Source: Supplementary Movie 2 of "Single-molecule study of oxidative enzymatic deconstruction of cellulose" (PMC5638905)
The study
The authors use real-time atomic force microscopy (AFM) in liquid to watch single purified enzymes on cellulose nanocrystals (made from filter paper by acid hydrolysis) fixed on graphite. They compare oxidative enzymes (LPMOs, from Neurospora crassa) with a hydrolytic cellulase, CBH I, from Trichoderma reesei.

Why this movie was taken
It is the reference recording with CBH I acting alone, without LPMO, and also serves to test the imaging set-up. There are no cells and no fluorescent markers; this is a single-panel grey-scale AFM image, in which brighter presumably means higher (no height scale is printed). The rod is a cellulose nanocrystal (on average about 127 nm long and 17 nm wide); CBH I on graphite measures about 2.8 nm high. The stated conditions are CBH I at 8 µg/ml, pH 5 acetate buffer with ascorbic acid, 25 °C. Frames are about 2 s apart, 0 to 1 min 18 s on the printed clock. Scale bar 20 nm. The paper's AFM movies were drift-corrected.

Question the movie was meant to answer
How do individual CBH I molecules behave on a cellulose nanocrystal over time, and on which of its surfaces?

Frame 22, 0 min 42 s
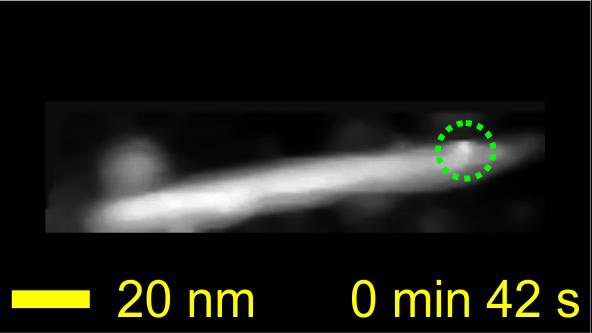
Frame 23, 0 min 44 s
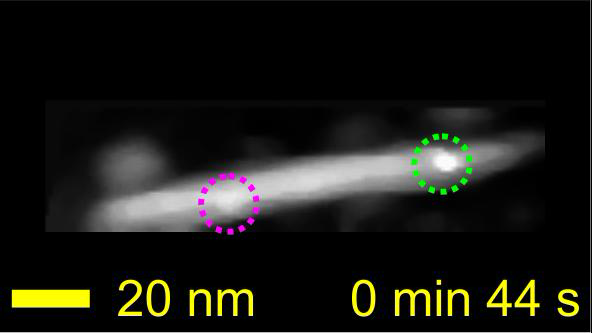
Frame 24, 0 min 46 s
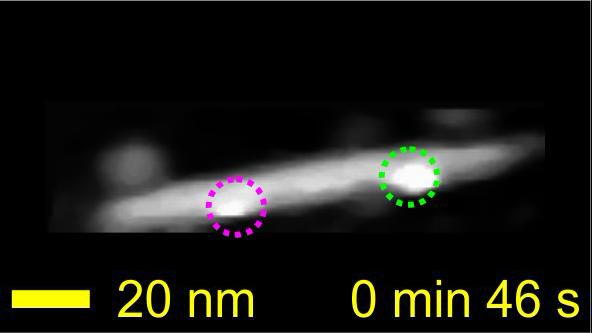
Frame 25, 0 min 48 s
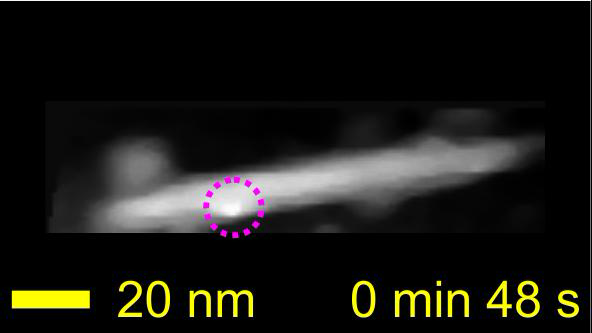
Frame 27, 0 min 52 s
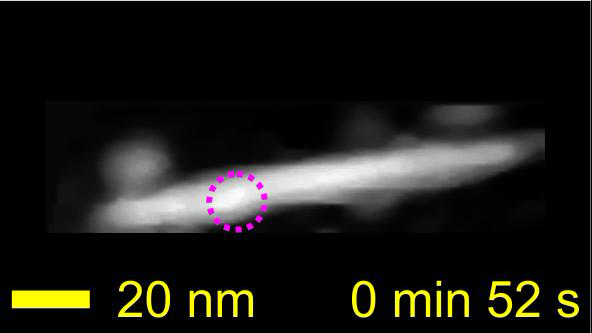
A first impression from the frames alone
A step remains in the crystal crest after the tall body leaves, as if one surface layer was lost on that side. Seen: after the tall body of frames 20-21 disappears, the crest toward the thinner end is duller relative to the crystal's middle. By frames 32-36 the brighter crest ends quite abruptly about 30-35 nm from the thinner end, close to where the tall bodies sat. No enzyme is visible there then, so it is not a bound molecule. Known: CBH I removes surface chains along the crystal axis, so it could thin a crystal without shortening it. Inference: a patch of surface layer may have been stripped. The drop was already present at 42 s, before the 42-46 s run, so that run cannot have caused all of it. One molecule cutting a single chain would also be unlikely to lower most of the visible width within a few seconds. Lifting of an already loosened layer, by enzyme or tip, seems at least as likely.

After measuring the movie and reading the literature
Dimming end of cellulose rod, cause undecided
On the one cellulose crystal filmed with this enzyme alone, one end really does look lower late in the recording, but the opposite end had already brightened, the picture was rescaled and levelled frame by frame, and no true heights are available, so an imaging effect is somewhat more likely than a stripped surface layer.

What cannot be tested comes first: there are no raw heights, no retrace and no control without active enzyme, and only one crystal. The cause of the change is therefore undecided.

What is seen: on this single crystal (1 of 1) the crest toward the thinner end becomes dimmer. Relative to the middle it goes from 0.88 to 0.74; 14 of 16 usable frames from 25 on, and all 8 of 33-40, fall below the lowest of 14 earlier ones. The shoulder of the bright crest moves from mostly 8-16 nm to 18-28 nm from the tip. The same measure recovers circled enzyme bodies.

Timing is open. Frames 1-19 show no significant trend, frames 25-40 continue to fall, and line, step and mixture fit about equally well. So the main drop could have happened in frames 20-24, around the tall bodies. That is friendlier to the first reader than my first version. On the other hand a small body still sits at the shoulder in frames 25, 28 and 31-33, so the place is empty only later.

Against a stripped layer: the left crest brightens by a similar amount in 8 of 8 late frames, and hydrolysis cannot add cellulose. The rod appears 6 nm longer, landmarks slide relative to a spot on the crystal, every frame is stretched to white, and frames were plane fitted and corrected in x, y and z. A tilt fitted on the rest of the crest predicts the late right end (residual -3.6±9.8 grey). A rough rate estimate gives a single CBH I minutes for even one sheet.

Against an imaging cause: the left end rises first and the right falls later, and the tilt fit misses the right end by +16 grey in frames 11-19. Left background and globule do not follow a plane. Two of three Movie 4 crystals stayed steady. No specific artefact is demonstrated.

I put an imaging or processing effect at about 50%, crystal rocking or tip change 15%, departed adsorbate 15%, a lifted loose layer 12%, and stripping by hydrolysis 8%.

The source passages and figures I read, including Supplementary Figs. 4 and 5, do not report it. Nearest is PMC9442579, with calibrated cellulose loss by the same enzyme. What would be new is fast local loss on a nanocrystal by CBH I alone, which this display cannot establish.

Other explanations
(a) CBH I strips a surface layer by hydrolysis, about 8%. FOR: crest falls more than flanks; most of the drop lies between frames 19 and 25 and continues afterwards, which fits progressive local loss; landmarks do not follow a plane. AGAINST: left end brightens; rate. Estimate (uncalibrated): bodies are about 60 grey above neighbouring crest; if 2.8-4 nm tall, the 30-40 grey drop is 1.5-2.5 nm, several sheets. One 0.5 nm sheet over 30 x 10 nm is about 450 cellobioses; at 3.1 nm/s one enzyme needs about 150 s.
(b) Already loosened layer or fibril lifted by enzyme or tip, about 12%. FOR: needs no bulk hydrolysis and fits a drop during frames 20-24; the authors say tip contact helped detach an already loosened fibril and show tip-movable fibrils, both after LPMO. AGAINST: no displaced strip seen; not reported for CBH I alone.
(c) Adsorbed enzyme or debris early on, later gone, about 15%. FOR: bodies repeatedly at x 410-460 up to frame 24. AGAINST: frames 1-4 show a smooth crest.
(d) Crystal rocking or tip change, about 15%. FOR: ends change at different times, rod length and globule shape change. AGAINST: ridge angle about 8.9 -> 9.1 degrees, mid section unchanged.

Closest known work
Nearest: PMC9442579 (opened by keyword): AFM of T. reesei cellulases incl. Cel7A (=CBH I) alone on bacterial cellulose, measured volume loss, continuous removal that may be single layers, multilayer jumps only with endoglucanase. Same: enzyme, method, thinning. Left as new if real: a fast drop over the last 25-30 nm of a nanocrystal with CBH I alone; not established here.
PMC4828794 (opened): CBH I with beta-glucosidase, layers reported peeled, over up to 500 min.
PMC5815216 (opened): Cel7A with LPMO, ribbon height falls over 106-149 min.
PMC8576811 (opened): uppermost fibrils tip-movable after cellulosome action.

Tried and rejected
Withdrawn from my first version: 'the trend begins early and excludes a step' (no trend within frames 1-19, p=0.29; models within about 4 BIC units). Rejected as sole causes: brightness gain alone (two ends move oppositely); additive plane alone (landmarks flat); axial drift alone (rod-end-normalised profiles still differ); uniform tip blunting (mid section unchanged). Positive control: the measure finds circled bodies in frames 9, 10, 16 at +66 to +77 grey. Movie 4 and 6 fixed-line profiles in a check discarded for drift; Movie 4 redone in a check.

